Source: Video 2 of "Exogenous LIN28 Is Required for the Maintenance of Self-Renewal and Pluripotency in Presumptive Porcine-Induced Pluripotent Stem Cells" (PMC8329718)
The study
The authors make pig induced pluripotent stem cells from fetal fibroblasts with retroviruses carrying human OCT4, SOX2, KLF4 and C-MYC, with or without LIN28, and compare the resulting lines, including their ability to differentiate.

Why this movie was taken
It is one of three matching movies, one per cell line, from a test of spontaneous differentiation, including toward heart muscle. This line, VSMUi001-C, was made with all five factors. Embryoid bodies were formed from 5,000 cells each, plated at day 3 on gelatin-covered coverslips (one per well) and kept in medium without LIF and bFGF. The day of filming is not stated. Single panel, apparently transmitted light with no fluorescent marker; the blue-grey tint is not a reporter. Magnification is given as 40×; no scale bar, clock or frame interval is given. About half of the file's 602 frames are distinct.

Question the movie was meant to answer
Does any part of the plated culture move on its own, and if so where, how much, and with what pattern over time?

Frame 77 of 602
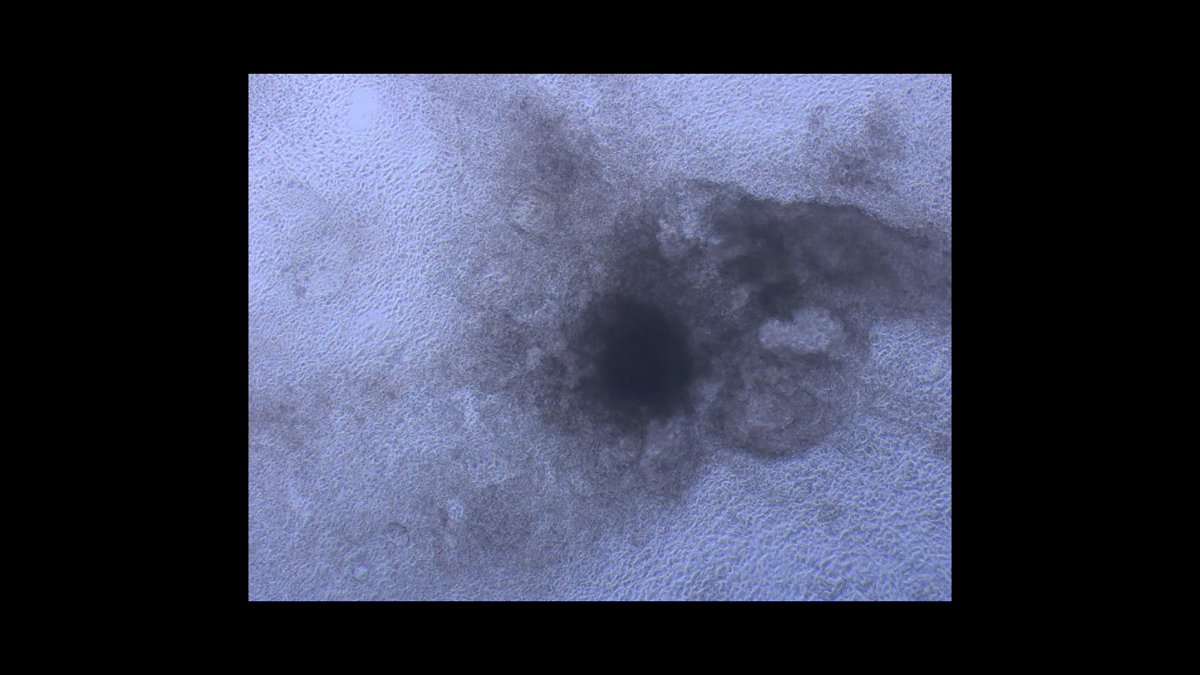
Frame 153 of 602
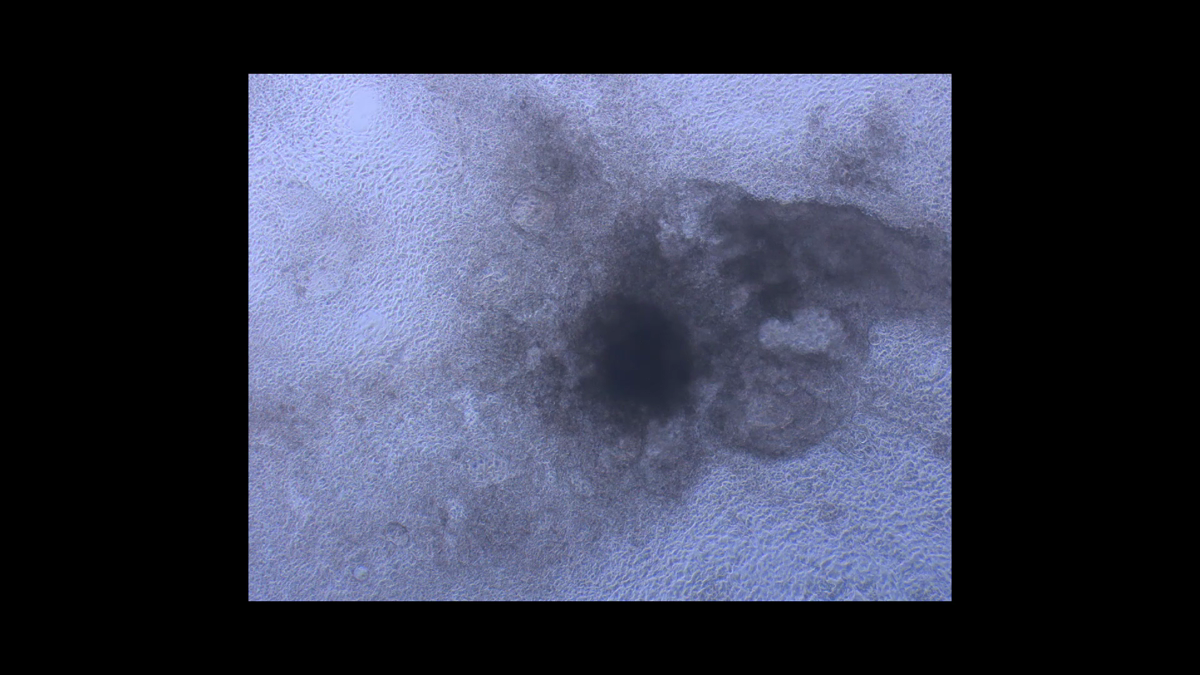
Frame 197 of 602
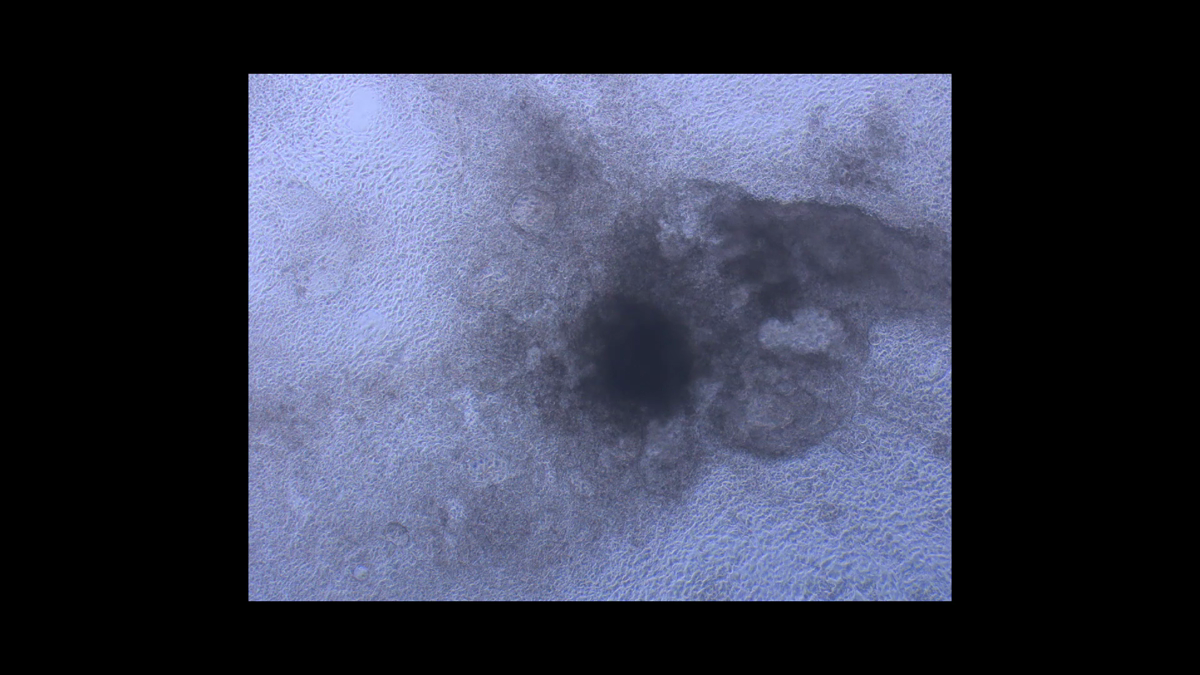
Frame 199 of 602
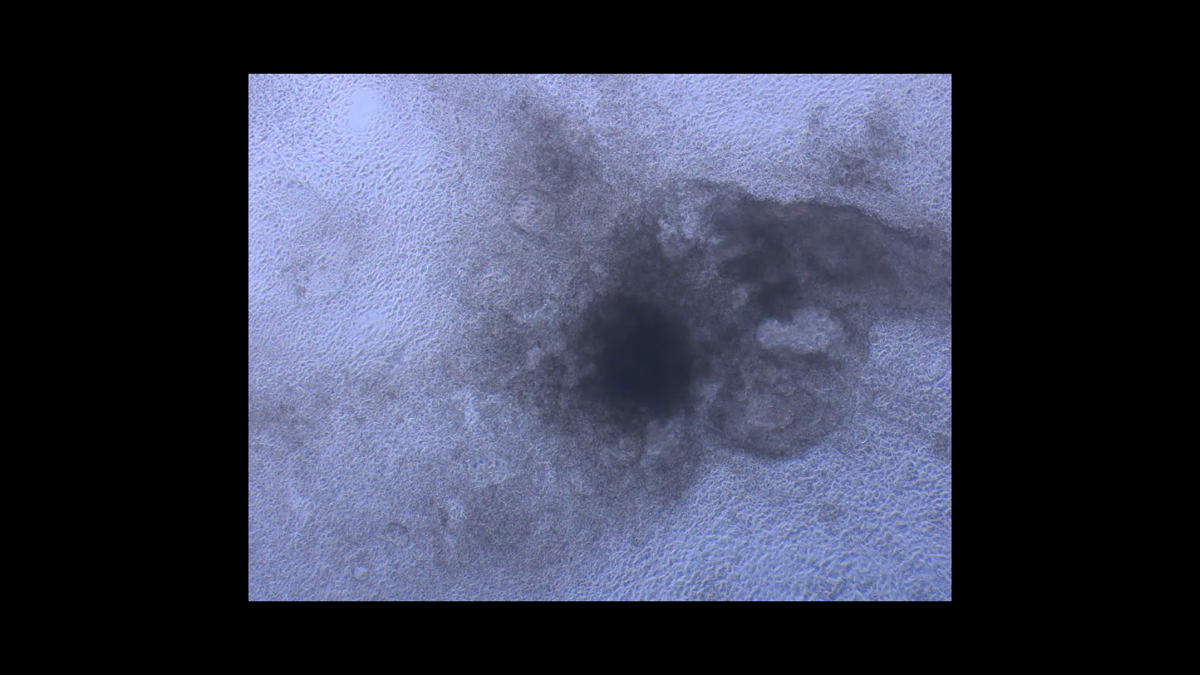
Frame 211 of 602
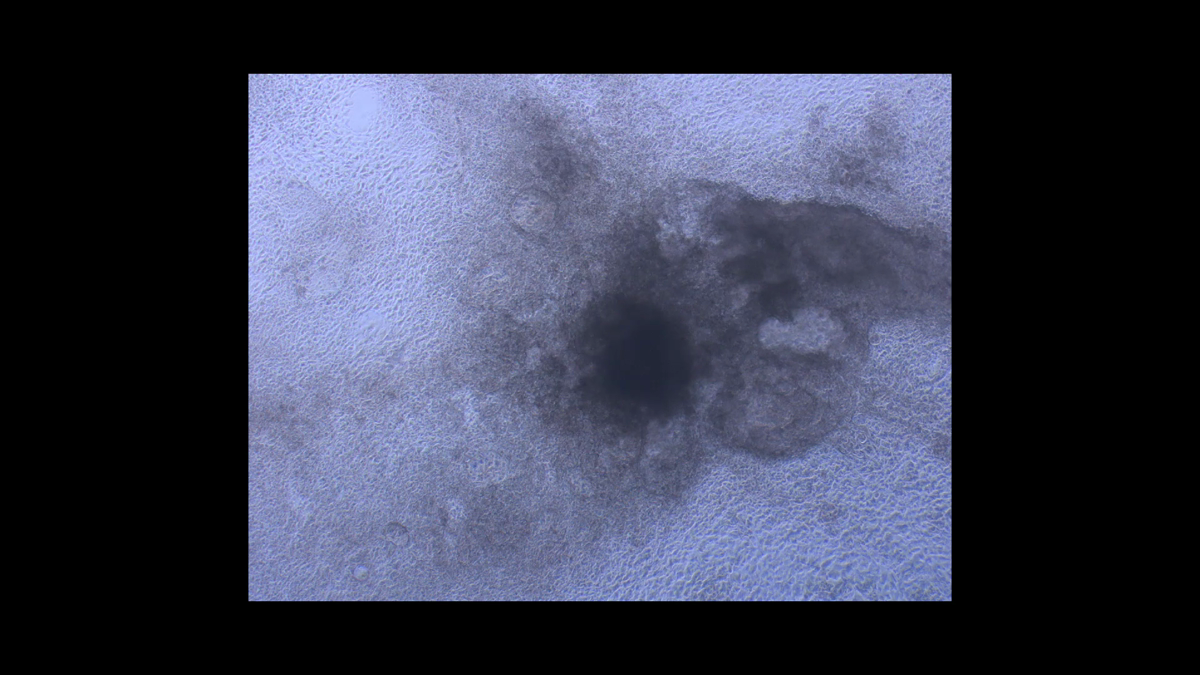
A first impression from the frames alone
Two contractile sites in one embryoid body keep different rhythms with no fixed phase. Seen: the core begins to pull near 61, 133, 199, 265, 337, 403, 445, 511 and 559, and the patch near 43, 127, 211, 301, 391, 487 and 553. The patch fires just before, just after and midway between core beats, and at 487 it beats while the core is fully relaxed. The compact, darker patch is visible at 211, 301 and 391, when the core is at rest. Established: well-coupled cardiac tissue follows its fastest pacemaker at a fixed delay. Inference: each site has its own pacemaker, and poorly conducting tissue separates them. Counting a culture as simply 'beating' would miss this.

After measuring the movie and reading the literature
Three beating sites, different rhythms, in one culture
In one plated clump of pig stem cells, the centre and a nearby patch beat at different rates with no fixed delay between them, while a third faint spot contracted after every second beat of the centre.

Limits first. This is one embryoid body with seven patch beats. Voltage or calcium imaging, pacing and connexin staining cannot be run here, so pacemakers and block are inferred from motion. One measurement cuts against full independence: four consecutive patch beats (127 to 391) fit a 5:4 ratio with the core to within 0.05 of a cycle before the next two miss by about 0.6.

What is seen is clear. The core pulls the surrounding tissue inward nine times; a patch in the upper-left arm, beside a small round vesicle, contracts seven times on another schedule. The patch area shrinks in 7 of 7 of its own beats while tissue around the core stays still, and is stretched in 7 of 9 core beats; one exception overlaps a patch beat and the other is near zero. So the patch contracts by itself. Three of its seven onsets coincide with the file's 30-frame refresh, four do not, and rest frames and background are flat. The same refresh did create a false second rhythm in Video 3.

Mean intervals are 85 frames for the patch and 62 for the core, which excludes one-to-one coupling. The patch's lag after core beats is no more regular than shuffled intervals (p=0.28), but that test is weak. Separate pacemakers are the best reading, at about 80%; weak interaction or a temporary lock remains possible.

The reader missed a third site. A faint island at lower left shrinks in 5 of 5 events and in 0 of 9 core beats. Each event comes 12-18 frames after an alternate core beat, and its intervals shorten when the core speeds up (138, 138, 114, 114 against 132, 138, 114, 114; p=0.002, chosen after seeing the data). It is probably a 2:1 follower of the core, by conduction or stretch. Thus 'each site has its own pacemaker' may hold for core and patch but probably not for the island.

Videos 1 and 3, from other lines, each show one area with one rhythm: 0 of 2 repeat it. One movie per line says nothing about line differences.

The paper reports beating percentage and area. Figure 6A draws core and patch as one area and the island as another; no rhythm or synchrony was found in text or supplement. The nearest paper opened, PMC3123623, shows independent and intermittently locked rhythms in poorly coupled heart cells. What remains new is only this instance: a dissociated site and a 2:1 follower in one pig embryoid body. The poorly conducting tissue is untested.

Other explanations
1) Compression artefact, about 1%. For: 3 of 7 patch onsets fall on refreshes. Against: 4 of 7 do not; local shrinkage in 7 of 7; rest and background flat.
2) Passive movement of the patch by the core, about 2%. Against: the two motions have opposite sign in 7 of 9 core beats, and the core is not contracting in 7 of 7 patch onsets.
3) One pacemaker with complex block (5:4, 4:3) or a lock that slipped, about 15%. For: 5:4 fits four beats within 0.05 cycle. Against: residuals of +0.45 and +0.38 for the last two, against -0.15 to -0.24 before; 4:3 fits worse. A short lock followed by a slip cannot be excluded.
4) Weakly coupled pacemakers that reset each other at times: not separable from the best explanation.
5) Island as a third free pacemaker, about 25%. For: five beats only; test chosen after seeing the data. Against: lag 12-18 frames in 5 of 5 and intervals that follow the core's change of rate.
6) Island triggered by stretch rather than conduction: not excluded. In core beats the island is slightly stretched (+0.1 to +1.1 in 9 of 9).

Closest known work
Nearest: PMC3123623 (opened). Heart cells not in contact beat independently; pairs joined by a fibroblast synchronise, then lose it for spells under 30 beats. Same: independent rhythms through poor coupling, and locks that come and go. Differs: on-chip single cells. Left as new: the same behaviour at tissue scale in one pig embryoid body, with a 2:1 follower beside a dissociated site.
PMC4710702 (opened): human iPSC heart-cell clusters often show low regional Ca2+ synchrony; calcium, disaggregated embryoid bodies.
PMC4700458 (opened): beating areas cut from human embryoid bodies differ in rate, some unstable; compared between clusters.
PMC8869955 (opened): Cx43 overexpression gives faster, more rhythmic embryonic-stem-cell clusters; mechanism only.
PMC4736407 (opened): adult cardiac fibroblasts cause irregular beating; propagation-block patterns looked for and not seen.
PMC5347996 (opened): beating foci in attached embryoid bodies; no timing between them in the passages read.
PMC8633008, PMC8721037 (opened): beating analysis in embryoid bodies; no inter-site timing in the passages read.
Lead from memory, untested: older reports of propagation failure in embryoid-body outgrowths; a search did not find them.

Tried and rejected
Refresh artefact as cause of the patch signal. Right-hand arm as the second site (follows the core). Block displacement inside the opaque core (low contrast, refresh steps; not used). Second rhythm in Video 3 (refresh artefact). Island locked to the patch (lags 36, 6, 54, 78, 30). A 5:4 or 4:3 lock over the whole record (5:4 not rejected for 127-391). Absolute rates: no verified clock, so frames only. A check returned nothing and was rerun as checks.

